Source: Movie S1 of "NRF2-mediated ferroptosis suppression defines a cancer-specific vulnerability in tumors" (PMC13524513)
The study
The authors use mice in which KrasG12D starts lung tumours and tamoxifen-activated Cre later deletes Nrf2, a regulator of antioxidant and iron genes. They test whether established tumour cells need NRF2 and whether ferroptosis, an iron-dependent cell death, is involved.

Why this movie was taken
To follow mRNA in single living cancer cells isolated from these mice. Cells were transfected with LNA probes that are quenched until they bind their target mRNA, reversibly. Labels: green, Nrf2 mRNA; red, Ptgs2 mRNA, commonly used as a ferroptosis marker. Cells were probably given 4-hydroxytamoxifen (4-OHT) to delete Nrf2; the file does not say whether this is a treated or control culture. One two-colour field, confocal microscope. In the paper, 0 h is when dishes reached the microscope after 24 h of treatment; images were taken every 8 h over 72 h. The file has only about 6 distinct frames and no clock, so its exact span is unsure. Scale bar length is not printed (100 µm in the related figure). Published traces were normalised to control to reduce the influence of photobleaching; whether this movie was corrected is not stated.

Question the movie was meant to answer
Do the Nrf2 and Ptgs2 mRNA signals in individual cells change over time, and if so, how?

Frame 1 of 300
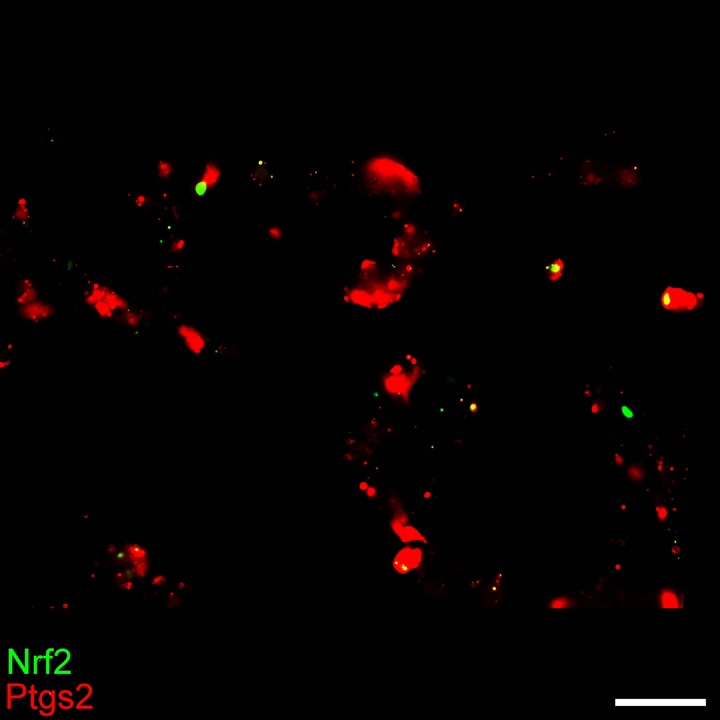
These are KrasG12D-driven mouse lung tumour cells, in which oncogenic signalling raises the demand for antioxidant defence. NRF2 normally meets part of it: KEAP1 marks NRF2 for degradation until oxidative stress frees it to switch on genes for glutathione synthesis, NADPH production and iron storage. If Cre removes Nrf2, lipid peroxides and reactive iron could build up and push cells toward ferroptosis. Ptgs2, which encodes COX-2, often rises in ferroptosis, but inflammatory and KRAS signalling induce it too, so it is only a marker. The LNA probes fluoresce on binding either mRNA, letting each cell be followed over time.

At the start, the cells are very uneven. Ptgs2 signal fills the bodies of scattered cells, some elongated and some rounded or lobed, while others show only faint grains. Nrf2 signal is sparse, limited to a few compact bodies and small spots, some overlapping Ptgs2. Low Nrf2 would fit deletion during the 24 h before imaging, but with treatment unknown, low expression or poor probe uptake fits too. The brightest spots may be probe trapped in endosomes or debris rather than mRNA, and the rounded, fragmented Ptgs2-positive shapes may be stressed or dying cells, which one frame cannot establish.

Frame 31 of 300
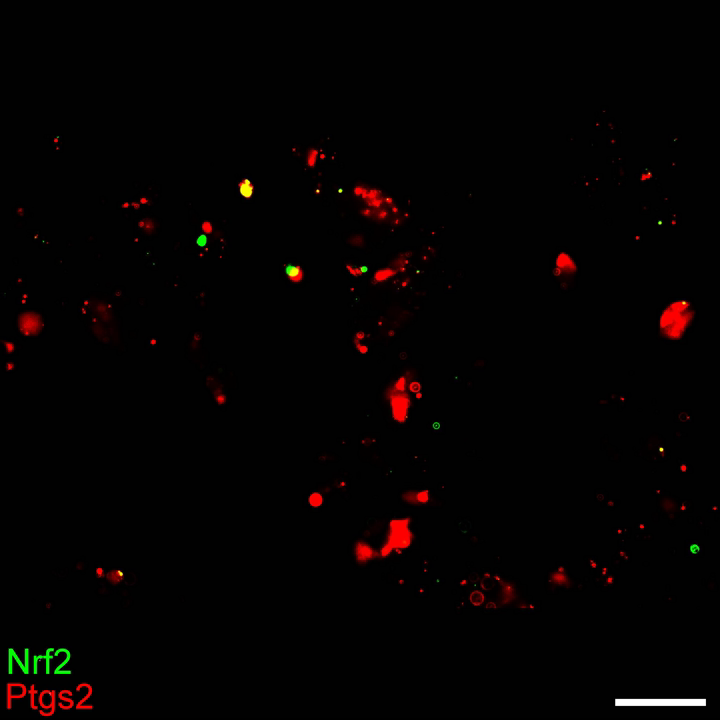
The cells are losing signal unevenly, and two of them appear to lose Nrf2 signal while keeping Ptgs2. The Ptgs2-positive cells at upper right and near the right edge each held a compact Nrf2-positive body; now the first has none and the second only a speck. Falling Nrf2 mRNA would fit, but so would an attached Nrf2-positive particle or small dying cell moving off. Nrf2 has not fallen across the field: a compact Nrf2-positive body lies beside a Ptgs2-positive one, and two bright double-positive bodies now stand out nearby. They may be cells retaining transcript, or rounded dying cells and debris holding both probes. Cells move over the long gap, so matching is uncertain.

Summed Ptgs2 signal drops by about a third, but not in step. The large, smooth cell at the upper centre is replaced by a cluster of granules, the lobed group below it shrinks to a smaller body with fragments, and an elongated cell to their left largely fades, while the central and right-edge cells stay strong. Ptgs2 mRNA has AU-rich elements, and its half-life was about 4 h in stimulated HeLa cells (PMC4598787), so decay between images is plausible. Granules could also be probe in endosomes or a cell fragmenting, and neither identifies ferroptosis.

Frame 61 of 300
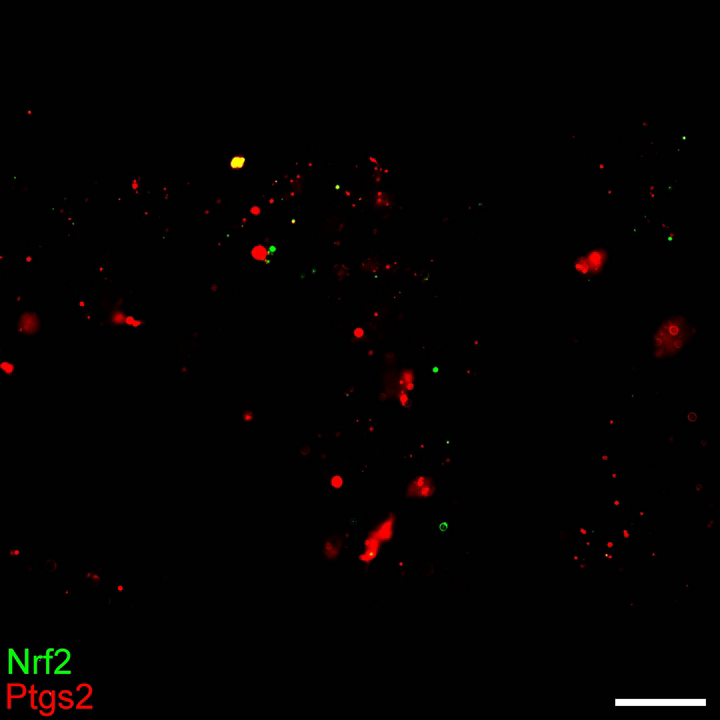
Neighbouring cells now move in opposite directions in Ptgs2 signal. The large cell near the right edge keeps roughly its place and outline but dims by more than half, while the cell at upper right spreads into a two-lobed body and keeps its signal or even gains some. Uniform bleaching or a field-wide focus change would not produce that difference. Elsewhere the elongated central cell shrinks to granules over a faint body, a cell below it shows two bright clumps in a dim cytoplasm, and the elongated cell at the bottom stays bright. Falling Ptgs2 transcript in particular cells could explain this, as could leakage through damaged membranes or probe moving into lysosomes. The granules may be newly formed, or already present and only now visible as the diffuse signal fades. If the bar is 100 µm, they are typically about 4 µm wide, too big for single mRNAs or typical P-bodies, and more like probe-filled vesicles or dying-cell fragments.

Nrf2 signal also falls, by about 40% in sum. One double-positive body near the top probably persists at nearly full strength; the second is gone or reduced to small Nrf2 spots beside a round Ptgs2 body, and the separate compact Nrf2 body is no longer identifiable. Loss of transcript or movement of these bodies are both possible, so this does not show deletion or ferroptosis.

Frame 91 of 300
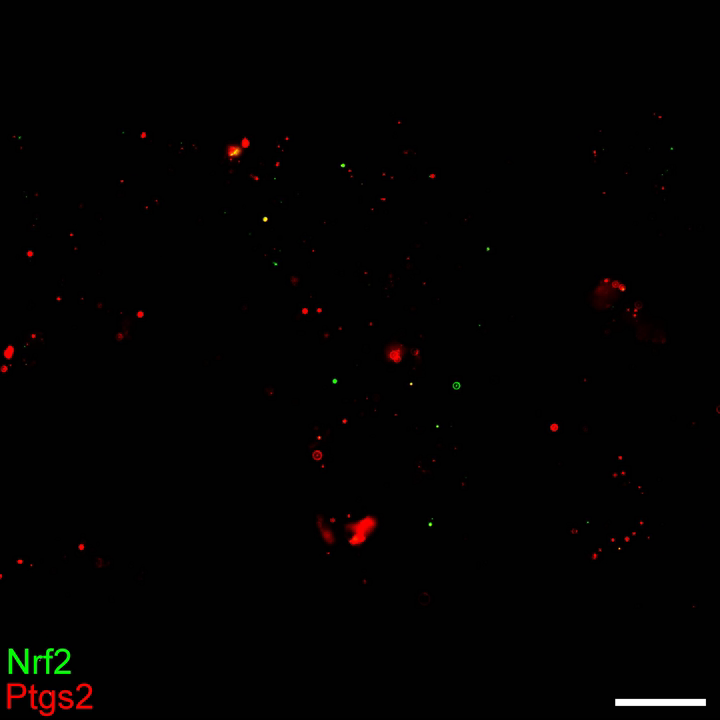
More cells lose diffuse Ptgs2 signal, and the holdouts are now joining the decline. The upper-right cell, still bright before, is probably the dim body now carrying a few bright granules at its edge, while its neighbour near the right edge has almost faded out. The central cell again shows a clump within a faint halo, and the two-clump cell below it is no longer identifiable. The elongated cell at the bottom becomes more compact but stays intense, so bleaching alone would not easily explain such unequal loss, although display saturation could hide partial dimming there. Transcript decay, leakage or probe sequestration in lysosomes remain possible.

The persistent double-positive body near the top, if matched correctly, is now mostly Ptgs2-positive with only a thin streak of Nrf2 signal. Falling Nrf2 mRNA would fit, but so would rotation, defocus or separation of clumped debris. The isolated Nrf2 spots and rings shift position without any cell body around them, so they are probably loose particles and poor evidence of expression.

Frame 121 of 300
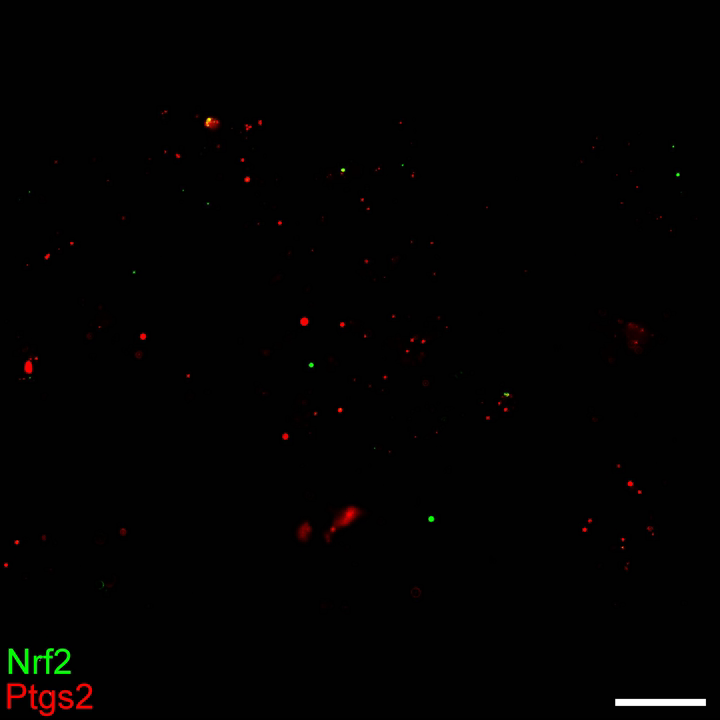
The last strongly Ptgs2-positive elongated cell has now joined the decline. The bottom cell keeps a body with a tapered, beaded tail while its summed signal roughly halves, from partly clipped brightness to a graded glow. Its dim neighbour becomes shorter and rounder but loses little signal. Two adjacent cells differing this way argue against uniform bleaching or a field-wide focus shift as the main cause, and retained shape argues against complete disintegration. Transcript decay or slow leakage in the brighter cell remain possible, although clipping hid part of its earlier course.

The central cell has lost its clump and halo, leaving a few separate granules over faint haze if matched correctly. On the right side only one dim, speckled body remains where two cells stood; it could be either of them. Compact Ptgs2 spots remain bright elsewhere, as expected if probe persists in lysosomes or debris while the cytoplasmic signal falls.

Nrf2 signal is down only slightly over this interval and remains confined to compact bodies and spots. The probable double-positive body near the top carries Nrf2 at one edge and weaker, grainy Ptgs2. A small double-positive speck beside Ptgs2 granules, right of centre, could be vesicles in an otherwise dark cell. None of this identifies ferroptosis.

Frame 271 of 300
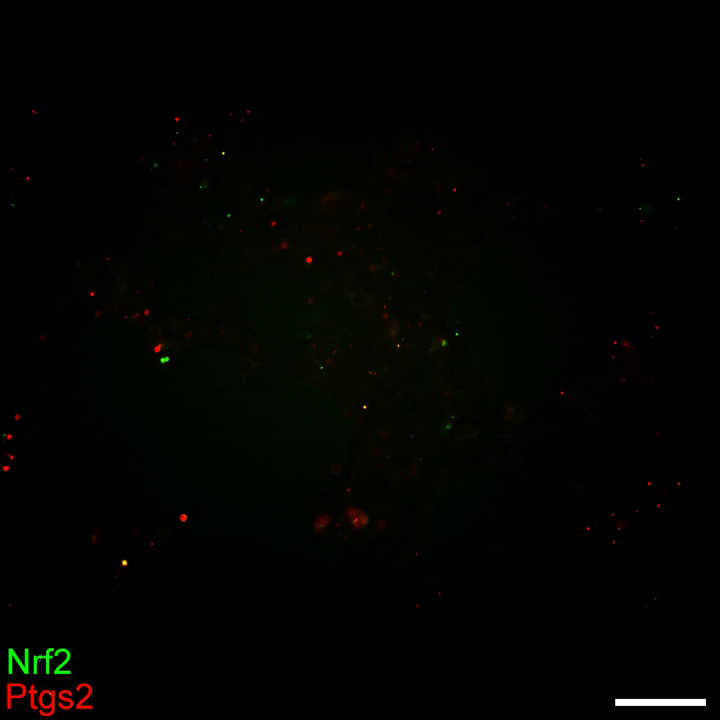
The cells' strong whole-body Ptgs2 signal is nearly gone, and the remaining loss is slow and uneven. The two bottom cells hold their places and touch briefly; then the one with the beaded tail rounds up and ends as a dim, mottled body with a few bright granules. Rounding would fit retraction under stress or death, with probe collecting in vesicles, but detachment or focus change is also possible. The right-side cell is reduced to faint haze and scattered granules.

A much weaker Ptgs2 haze appears across the central cell mass from about frame 181, before any broad Nrf2 background. By frame 271 a diffuse Nrf2-channel glow fills the centre of the field, and mottled cells stand out in both channels against smooth areas with curved edges. Weak Ptgs2 expression, autofluorescence or leaked probe taken up by neighbours could explain the early haze; the broad late glow is more likely medium fluorescence or an imaging or display change, so it does not show Nrf2 recovery.

The double-positive body near the top moves to the edge of the field with little Nrf2 left by frame 151, then is lost from view. A bright Nrf2 pair at left, by contrast, stays beside a faint Ptgs2-labelled body from frame 181 to 271, so it is probably attached to or inside a cell. Neither Nrf2 deletion nor ferroptosis is established.

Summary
KrasG12D lung tumour cells rely partly on NRF2 for glutathione synthesis, NADPH and iron storage; its loss could favour lipid peroxidation and ferroptosis. LNA probes here report Nrf2 mRNA and Ptgs2 mRNA, an inducible stress transcript that also responds to inflammation and KRAS.

At frame 1, Ptgs2 signal fills many cell bodies, while Nrf2 signal is confined to compact bodies and spots. By frame 31 two Ptgs2-positive cells on the right appear to lose Nrf2. Ptgs2 then fades cell by cell, with neighbours out of step; its summed signal is down by almost nine-tenths by frame 121, with only small changes and a slight bump at frame 181 afterwards. Summed Nrf2 holds to frame 31, falls by about three-quarters by frame 121, then stays roughly level. At frame 271 mostly compact spots remain, the bottom pair is dim and rounder, and a broad background glow appears. The file holds ten distinct images, matching 0 to 72 h at 8 h steps, so most of the loss probably falls within 32 h, although no clock is shown. Transcript decay, leakage, probe sequestration and cell loss remain possible; uniform bleaching alone does not fit.

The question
Partly. Both signals change. Whole-body Ptgs2 falls at different rates in different cells and leaves granules; frames 31 to 121 show this best in the right-side cells and bottom pair. Nrf2 also falls overall, but it comes from a few compact bodies: the clearest drops are in the two right-side cells between frames 1 and 31 and in the probable double-positive body between frames 61 and 91. Departure of an attached particle could mimic the first, rotation or defocus the second. Some small spots change little for several images while cell bodies fade. In the paper's companion movie of other transcripts, Acsl4 signal rises while Akr1c6 falls, so loss is not inevitable for every probe, though dyes and exposures may differ. There is no general Ptgs2 rise, as might be expected if ferroptosis were inducing it, but a rise during the 24 h before imaging would be missed. Without treatment identity, a matched control or bleaching correction, signal change cannot be equated with mRNA change, Nrf2 deletion or ferroptosis.

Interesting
1. At frame 271 a mottled cell mass carries Ptgs2-channel haze, while smooth areas with curved edges lack that haze and glow evenly in the Nrf2 channel. The haze begins weakly in the central mass around frame 181, before the broad glow. The mass could be dim tumour cells still expressing some Ptgs2, or stromal cells taking up leaked probe; the smooth areas could be cell-free gaps filled with fluorescent medium, or unlabelled colonies. This would change which cells are being measured. Moderate confidence in the pattern, low in its cause. Test with brightfield, EpCAM, vimentin and a Cre-recombination reporter.

2. Ptgs2 signal changes from diffuse to granular, most clearly in the upper-centre cell between frames 1 and 31, if it is the same cell. Probe or damaged cytoplasm may be entering lysosomes, the cell may be fragmenting, or fading of the diffuse signal may unmask existing granules. Moderate confidence in the change, low in its cause. Test with LAMP1, a scrambled LNA, a death dye and fixed-cell FISH.

3. Compact Nrf2 bodies sometimes touch Ptgs2 bodies without fully mixing (frames 1, 31 and 271), and one Nrf2 pair stays beside a faint Ptgs2-labelled body from frame 181 to 271. This could reflect neighbouring cells in different states, engulfed debris or clumped probe held by one cell. Moderate confidence in the lasting contact, low in its cause. Test with membrane and nuclear dyes, z-stacks, faster imaging and swapped fluorophores.

